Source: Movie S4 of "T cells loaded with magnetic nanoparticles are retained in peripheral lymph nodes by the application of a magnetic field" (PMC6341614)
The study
The authors load T cells with iron oxide magnetic nanoparticles and test, in culture and in living mice, whether an external magnet affects where the cells go and how they behave.

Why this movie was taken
It is one of three intravital two-photon movies of the surgically exposed popliteal lymph node of a C57BL/6 mouse (no magnet, one magnet, two magnets). By file order this should be the one-magnet case, but the caption reads "in the absence of a single EMF", probably a slip, so the magnet condition is not certain. A 1:1 mixture of mouse primary T cells was injected intravenously just before recording: nanoparticle-free cells (blue dye) and nanoparticle-loaded cells (red dye). Grey is injected MECA79 antibody, labelling high endothelial venules. Single panel; z stacks of 11 to 15 slices, 4 µm apart, every 20 s; the printed clock runs from 0 to 16 min 40 s. Scale bar 20 µm.

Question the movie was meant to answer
How do loaded and unloaded T cells appear, distribute and move in the lymph node soon after transfer, and do the two populations differ?

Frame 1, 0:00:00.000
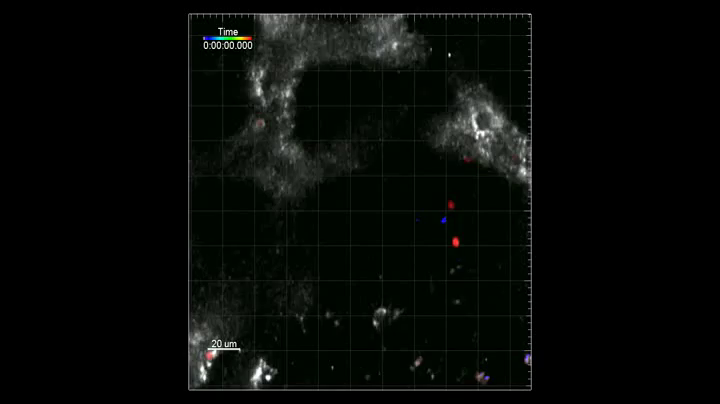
Blood-borne T cells are entering a lymph node through its high endothelial venules (HEVs), whose walls display the MECA79-reactive sugars that L-selectin grips. From other work, naive T cells roll on these walls, are signalled by CCL21 through CCR7, and arrest via LFA-1 on ICAM-1. They cross the endothelium in 1-2 minutes, but then crawl between endothelium and its stromal sheath for about 20 minutes on average before reaching the parenchyma, where they move at roughly 9 µm/min [PMC9715433]. The experiment asks whether iron oxide cargo, and perhaps a magnet, alters these steps, with unloaded cells sharing the same vessels as the internal control.

MECA79 outlines a branching HEV and a second segment nearby, where a dark hollow about 9 µm wide could be lumen or a gap between labelled cells. A few loaded cells overlie or abut HEV walls, one of them by the patch near the scale bar. Two more loaded cells and one clear unloaded cell lie roughly 30-50 µm from the nearest labelled wall. If they have already crossed, they are quick entrants or injection came some minutes before the clock started; they could also be in MECA79-negative capillaries. Small bodies carrying mixed signals far from the HEVs may be phagocytes holding antibody and dye, or autofluorescent cells. Loaded cells seem more numerous, but these counts are too small to show a difference, and one frame shows no motion.

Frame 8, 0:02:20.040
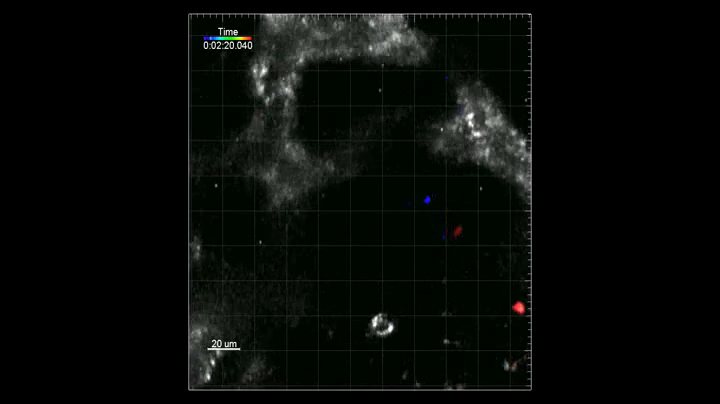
Both T cell types near the HEVs move at crawling pace, which rules out free blood flow and favours cells that have already crossed. The first unloaded cell covered about 10 µm in 40 s, overlapped the brighter loaded cell at 1:00, then slowed beside it and faded. Contact may have delayed it, though the two could simply overlap at different depths.

That loaded cell can be followed through the interval: it shifts only about 7 µm, partly toward the second HEV, and dims as if changing depth, while the second loaded cell fades from view by 1:00. The clear unloaded cell now visible is a different one: it appeared closer to the HEV while the first was still present. Another loaded cell appeared farther out and has barely moved.

The hollow in the HEV has blurred, while a MECA79-bright ring about 15 µm across has become complete, perhaps a small vessel or an antibody-laden phagocyte. The ring and the mixed-signal bodies shift by several micrometres while the HEVs hardly move, so the tissue is deforming or drifting in depth. The loss of the loaded cell near the scale bar therefore cannot be read as transmigration, and one slow loaded cell does not show a cargo effect. A faint loaded signal still overlies the first HEV, a few micrometres farther along the wall than at the start.

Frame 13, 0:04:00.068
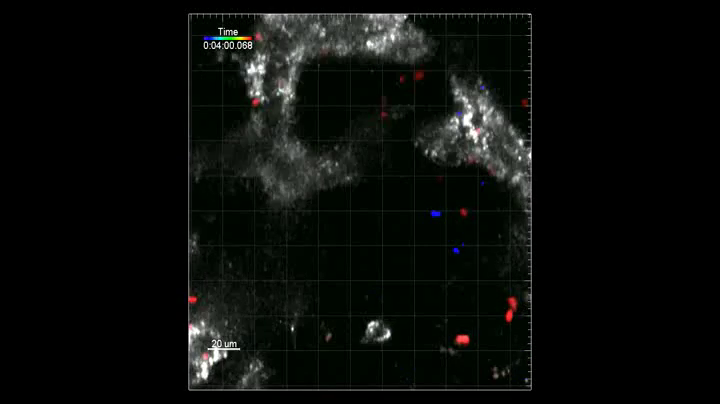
Loaded T cells are creeping along HEV walls and then being held there. On the first HEV a loaded signal, probably one cell, moves about 6 µm along the wall between 2:40 and 3:40, brightens and settles; at least one loaded cell within the second HEV persists near the same place for about a minute. This suits arrest, crossing, or slow crawling in the narrow space outside the endothelium, where T cells average about 5 µm/min in other work [PMC9715433]; the frames do not show which side of the endothelium they occupy. Many more T cells, mostly loaded, appear only in the last 20 s, just as MECA79 sharpens across the node. A focal or signal shift probably revealed much of this apparent influx.

Away from the walls, the central loaded cell shifted about 12 µm toward the second HEV, changing shape as it went. The unloaded cell beside it probably reappeared and crept the other way at a similar 5-7 µm/min. Any contact was therefore brief, and cargo has not immobilised this loaded cell.

The slow peripheral loaded cell elongated, perhaps polarising to crawl, and now lies against a second body, more likely a neighbour coming into view than a division.

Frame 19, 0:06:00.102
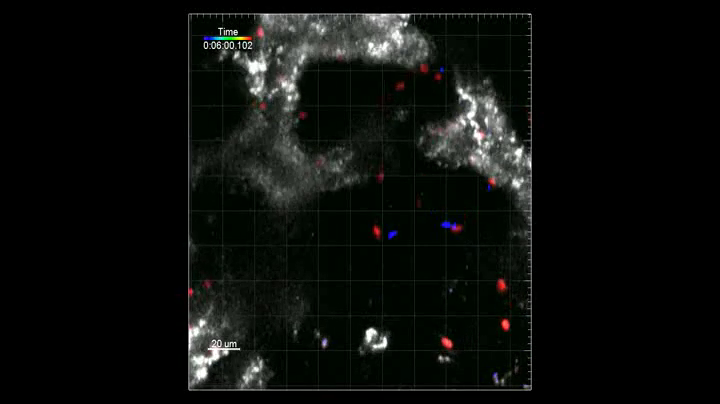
Loaded T cells are both crawling in the tissue and being retained at HEV walls. One in the second HEV and at least two along the first stay within about 5 µm for two minutes, which suits arrest, slow crossing or waiting just outside the endothelium. A loaded cell at the second HEV's edge brightens as an unloaded cell appears beside it, but neither is seen crossing. More loaded cells and an unloaded one have become visible just outside the free end of the first HEV, in the gap between the vessels.

The central loaded cell has turned back from the second HEV, and an unloaded cell has closed on it from about 17 µm to overlap. This is the other unloaded cell, not the earlier partner, so the first contact was not resumed. Random crawling on shared stromal tracks could explain this without adhesion.

The peripheral touching bodies have parted to about 23 µm. The one nearer the HEV elongated, then moved off at roughly 7-11 µm/min depending on which landmark is used, because the ring and its neighbours drift several micrometres while the HEVs move less. This fits independently motile neighbours. Loaded cells are therefore motile, at a pace similar to the few unloaded cells.

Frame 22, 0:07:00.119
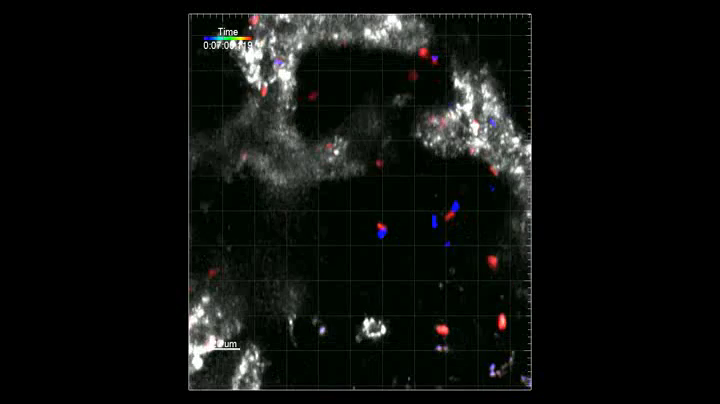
T cells of both types are crawling in the tissue while others stay at the HEVs. The ring, the mixed-signal bodies and the HEVs all shift together by about 7 µm, mostly in the last 20 s, so motion is read against them.

Relative to this tissue, an unloaded cell covers about 8 µm and a loaded cell about 6 µm as the two close from 10 µm to touch. The two peripheral loaded cells separate further, to about 36 µm, while a third barely moves. Each population thus spans slow and fast cells, as random stop-and-go crawling would produce.

The unloaded signal around the central loaded cell resolves into two cells. One moves off toward the second HEV while the other stays about 11 µm away, so the contact was loose.

Loaded cells on the HEVs keep their places. The unloaded cell at the second HEV's edge retreats about 8 µm from its loaded partner, probably heading into the parenchyma. Unloaded signal now overlies both HEVs, so both types associate with these vessels, though sharper MECA79 suggests refocusing contributes.

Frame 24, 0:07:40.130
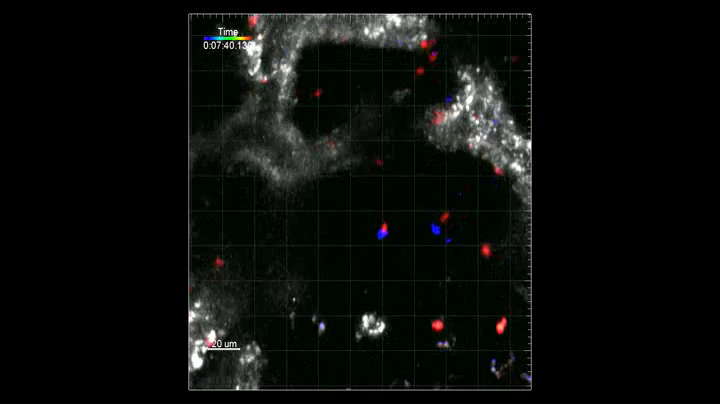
T cells of both types keep crawling in the parenchyma, and individual encounters last for different times. Measured against the ring and mixed-signal bodies, which drift about 2 µm, one peripheral loaded cell moves roughly 6 µm in 40 s, and another goes about as far from the MECA79-positive patch near the scale bar. That is near the pace reported for unmanipulated T cells [8.9 µm/min, PMC9715433], so cargo does not block crawling in these cells. A third loaded cell stays slow and rounded.

The unloaded cell that reached a loaded partner still touches it, within ordinary pausing. Around the central loaded cell, one unloaded neighbour heads on toward the second HEV and fades, probably leaving the slab. The other remains about 9 µm away.

In the second HEV, two faint loaded spots become one brighter patch, while an unloaded cell brightens at its edge. MECA79 dims at the same time, so a focal shift is likelier than new adhesion or exit.

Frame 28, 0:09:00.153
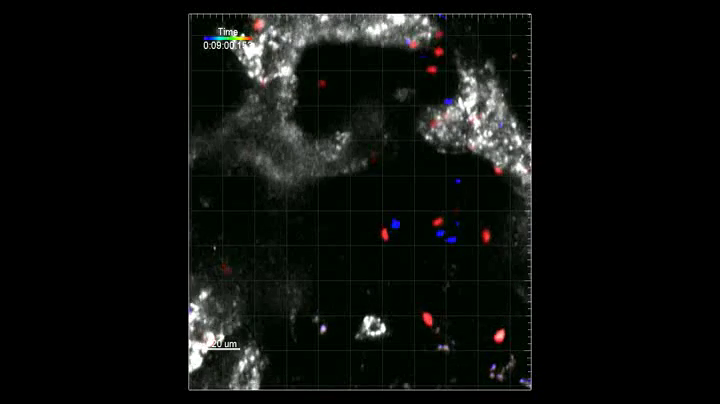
A loaded T cell that had seemed slow has now polarised and begun to crawl, so slowness here is a state cells pass through, not proof that cargo anchors them. Relative to the ring, this rounded peripheral cell moved about 8 µm in 80 s, elongating along its path by 8:40. The loaded cell nearer the second HEV covered about 10 µm, at ordinary crawling pace.

The unloaded cell touching a loaded partner slid around it and broke away, ending about 9 µm off. Their association of roughly two minutes was therefore transient, not a stable conjugate, or was partly overlap in depth. Beside the central loaded cell, unloaded signals merged and parted within a minute, which suits two cells passing better than division.

Three loaded cells now lie in file from the free end of the first HEV into the gap between the vessels. The farthest one moved about 8 µm through that gap, roughly 15 µm outside the wall, so they may be recent exits sharing a track, or cells that met by chance. A loaded cell at the second HEV's edge still holds its place. The combined patch inside the second HEV splits again as MECA79 sharpens, which suits a focal shift or one cell creeping toward the vessel's tip. No population difference is evident.

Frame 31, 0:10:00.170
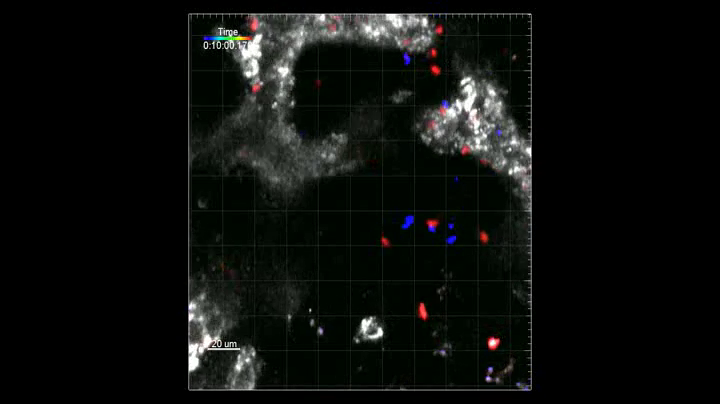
T cells at the HEVs are moving as well as being held, and an unloaded cell shows the clearest candidate yet for departure into the parenchyma. After sharing the first HEV's margin with a loaded cell, it elongates and moves about 8 µm into the adjacent tissue, mostly in the last 40 s, while the loaded signal stays over the wall and fades. Completed transmigration would fit, but so would a cell already outside peeling away.

A loaded cell crawls about 10 µm along the second HEV's edge, flattening and dimming, so sustained wall association need not mean arrest; in other work T cells search along the sheath for shared exit sites [PMC9715433]. Another brightens at that edge with little displacement, which could be emergence or a depth change. At the vessel's tip a loaded signal now lies against the unloaded cell.

In the tissue, the unloaded cell that broke away is now about 18 µm from its former partner, confirming a transient encounter. A different unloaded cell closes on the central loaded cell and overlaps it. One pair parting as another meets fits independent crawling, with no clear cargo effect.

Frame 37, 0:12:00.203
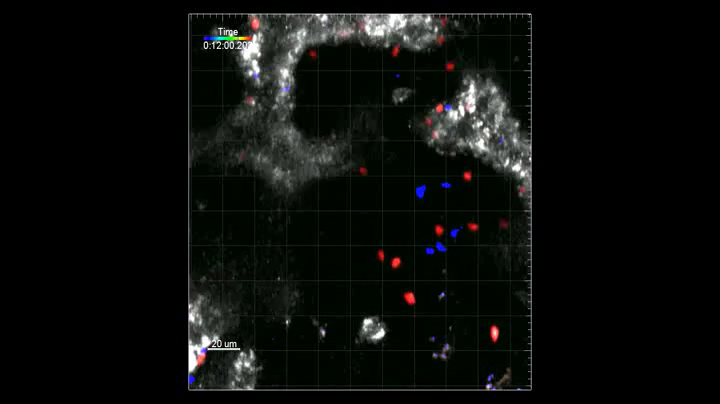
A loaded T cell now leaves the second HEV's edge, the counterpart to the earlier unloaded departure. The flattened cell I last saw dimming there brightens, rounds up and ends about 13 µm away in the parenchyma, so iron cargo did not trap it at the wall. The crossing itself was not seen, and it may already have been outside. The unloaded cell beyond the first HEV continues another 12 µm before fading, probably out of the slab.

Both types crawl at normal speed, with the ring drifting only about 1 µm. An unloaded cell travels some 20 µm toward the second HEV, fastest in a mid-interval burst, while a loaded cell goes about 18 µm toward the first HEV. Other loaded cells move 6-14 µm in differing directions, showing no obvious shared pull.

The unloaded cell overlapping the central loaded cell separates within about 40 s, another brief encounter. By contrast, a mixed pair stays at the second HEV's tip, so retention is shared too.

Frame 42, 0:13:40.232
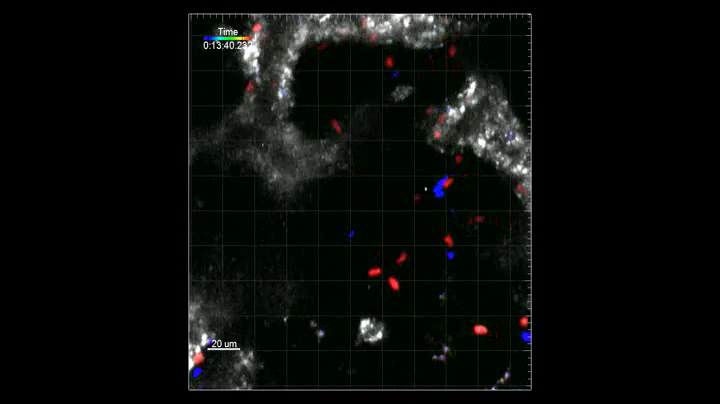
T cells of both types are gathering in the parenchyma while continuing to crawl, with the clearest mixed cluster so far just outside the second HEV. Two unloaded cells about 16 µm apart met within 40 s. The loaded cell that had left that HEV's edge joined them by 13:00, covering about 12 µm overall, and all three still touch. Extra unloaded signal over the loaded cell from 13:00 hints at another cell. They may share a stromal track or an unlabelled dendritic cell, though overlap in depth is possible.

Farther out, one of three loaded cells moves about 13 µm in toward the other two, which themselves part from about 10 to 19 µm; their moves of 6-13 µm differ in direction. Between the HEVs, two other loaded cells travel oppositely, so no common pull is evident.

A mixed pair also holds at the MECA79-positive patch near the scale bar: the loaded cell hardly moves while the unloaded one creeps about 5 µm along the margin. The pair at the second HEV's tip loosens: the loaded cell shifts roughly 7 µm along the wall and both dim, so the retention I noted was temporary or their depth changed. Several central cells of both types also fade, probably leaving the slab or its focus. A loaded cell appearing beside the first HEV is only a candidate exit.

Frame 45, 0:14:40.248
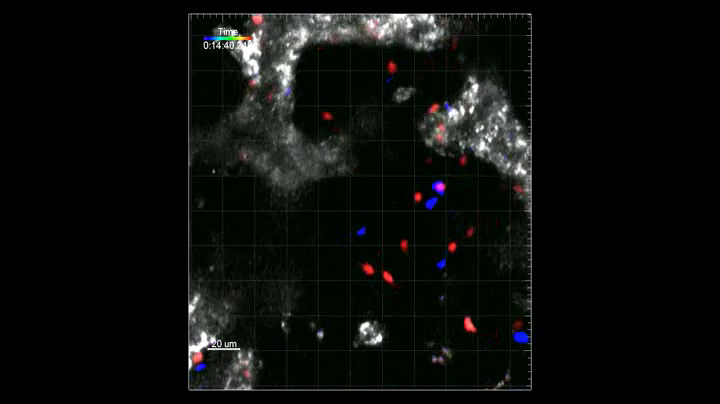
The mixed cluster is loosening one cell at a time, so the gathering outside the second HEV is dynamic. One unloaded T cell crawls off about 6 µm relative to the ring, while the other stays superimposed on the loaded cell from 14:00 through 14:40. That may be close contact or cells stacked in depth; the mixed signal alone does not show dye transfer or engulfment. Another loaded cell brightens nearby without moving, probably entering focus rather than being recruited.

Farther out, the three loaded cells move 5-10 µm with a shared component toward the HEVs. Two other loaded cells go the opposite way, which argues against a uniform pull. Nearby, a loaded and an unloaded cell almost touch, then separate to about 12 µm, while the unloaded cell changes shape as it crawls.

Loaded signals persist at the second HEV's tip, and the mixed pair there brightens again with sharper MECA79. Its earlier dimming was therefore probably mostly a depth change, not lost retention.

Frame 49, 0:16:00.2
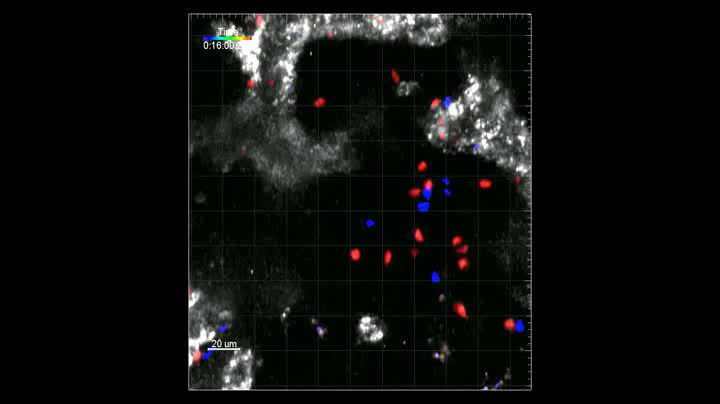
The superimposed loaded and unloaded T cells outside the second HEV come apart sideways, so they were separate cells stacked in depth or in loose contact, and engulfment or dye transfer is unlikely. By 16:00 they lie about 6 µm apart, still touching. Another unloaded signal emerges from beside them and ends about 11 µm off as two small spots, either two cells or one seen in parts, so I probably undercounted this cluster. One loaded neighbour barely moves, while another brightens between the HEV and the group and creeps about 5 µm.

Loaded cells also gather among themselves. One elongates and crawls about 14 µm past a slower loaded cell to lie between it and a third, which brightened in place. Corrected for tissue drift of 2-3 µm, other loaded cells cover 9-11 µm in diverging directions, one with a tapered rear suggesting a uropod. An unloaded cell covers about 11 µm, so cargo has no obvious effect on pace.

At the second HEV's tip the mixed pair holds, and near the scale bar an unloaded cell creeps about 6 µm along the vessel's margin past a stationary loaded one. MECA79 sharpens in the last 20 s, so newly visible cells need not be arrivals.

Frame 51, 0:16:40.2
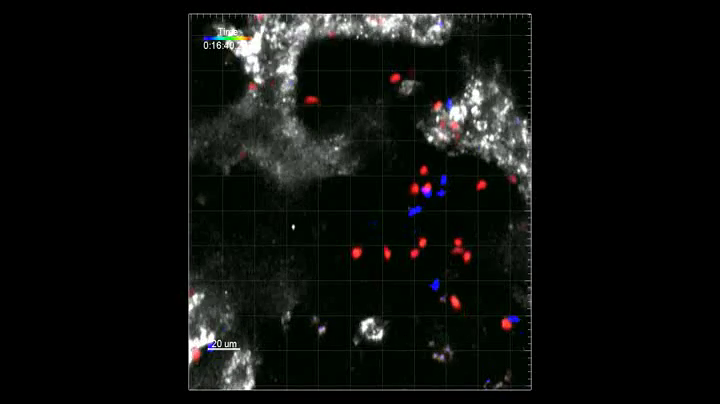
The last 40 s show both T cell types still crawling, with cell-cell associations forming and loosening. One loaded cell near the ring draws out a thin rear tail by 16:20, then largely retracts it as it moves about 6 µm the opposite way. This strengthens the uropod reading and shows that cargo does not prevent polarisation.

In the mixed cluster, I called the overlapping pair's separation too soon: they overlap again, while an elongated unloaded cell moves about 6 µm away. Farther out, a loaded cell closes on two others, and an unloaded cell slides around its loaded partner. Another loaded cell crawls about 6 µm toward the first HEV.

The second HEV's mixed pair stays put. Unloaded signals fade near the scale bar and mid-parenchyma, possibly by leaving the slab. Overall, both populations crawl, pause and associate with HEVs; no clear difference emerges, but one movie with uncertain magnet status cannot exclude a subtle one.

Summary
Blood-borne T cells enter a lymph node through HEVs, whose MECA79-reactive sugars support L-selectin rolling. In other work, chemokine signalling and integrin arrest lead to crossing in 1-2 minutes, then crawling outside the endothelium for about 20 minutes before release into the parenchyma [PMC9715433]. This movie mainly shows the later steps: wall association and crawling.

At 0:00 only a few T cells are visible. A loaded cell creeps along the first HEV and settles by 4:00, and loaded cells persist at both HEVs to 6:00 while cells of both types crawl nearby. A slow loaded cell polarises and starts moving by 9:00. An unloaded cell moves from the first HEV's margin into the tissue by 10:00. A loaded cell that had stayed at the second HEV's edge for over four minutes slides along it and leaves by 12:00. Both are candidate departures, as no crossing is resolved. The departing loaded cell then joins a mixed cluster outside that HEV by 13:40, which loosens and regroups.

By 16:40 roughly 15 loaded and six or seven unloaded cells are clear in the parenchyma. Real accumulation is likely, though refocusing inflates some increases.

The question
The movie answers this partly. Both populations appear at HEVs and in the parenchyma, pause, change shape and meet one another (6:00, 9:00, 13:40, 16:40). After 6:00, parenchymal tracks of two minutes or more give median speeds of about 6 µm/min for eight loaded and 7 µm/min for seven unloaded tracks, overlapping ranges close to those reported for unmanipulated T cells. Iron cargo does not immobilise these loaded cells, and their differing directions show no obvious common pull.

Numbers do differ: clear loaded cells outnumber unloaded ones about two to one at 16:40 despite the 1:1 injection. In the companion two-magnet movie loaded cells also lead about two to one throughout, while in the no-magnet movie they start ahead and end fewer than unloaded cells. That would fit magnetic retention, which the same group reports elsewhere [PMC6683429], but these are single fields, and unequal dye detection, delivery or viability could explain the ratios. Few tracks, depth drift and the uncertain magnet condition leave subtle motility differences, and any magnet effect, unresolved.

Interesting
1. T cells accumulate mainly beside the second HEV and in the gap between the vessels, where three loaded cells lie in file (9:00), while the tissue below the first stays sparse. Shared exit sites, known from other work [PMC9715433], or a paracortex-follicle boundary could explain this. The pattern is moderately certain, the cause is not; deeper stacks with stromal, B-cell and vessel-lumen labels would test it.

2. Loaded and unloaded cells repeatedly cluster outside the second HEV (13:40-16:40), and mixed pairs stay at its tip and at the patch near the scale bar. They might share a stromal track or visit perivenular dendritic cells, but chance crowding or depth overlap is possible. Confidence is low to moderate; CD11c and fibroblastic reticular cell reporters, finer z-steps and comparison with randomised tracks would help.

3. A 15 µm MECA79-bright ring and smaller mixed-signal bodies persist. The ring shifts about 12 µm relative to the HEVs in the first six minutes, then stays with them, and its hollow centre partly fills, as tissue deformation or a changing depth would produce. It could be a small vessel or antibody-laden phagocyte; the bodies could be phagocytes holding dye or antibody, or autofluorescent cells. Their persistence is clear, their identity is not. CD31 and CD169 or F4/80 staining, isotype antibody and dye-free recipients would separate these possibilities.

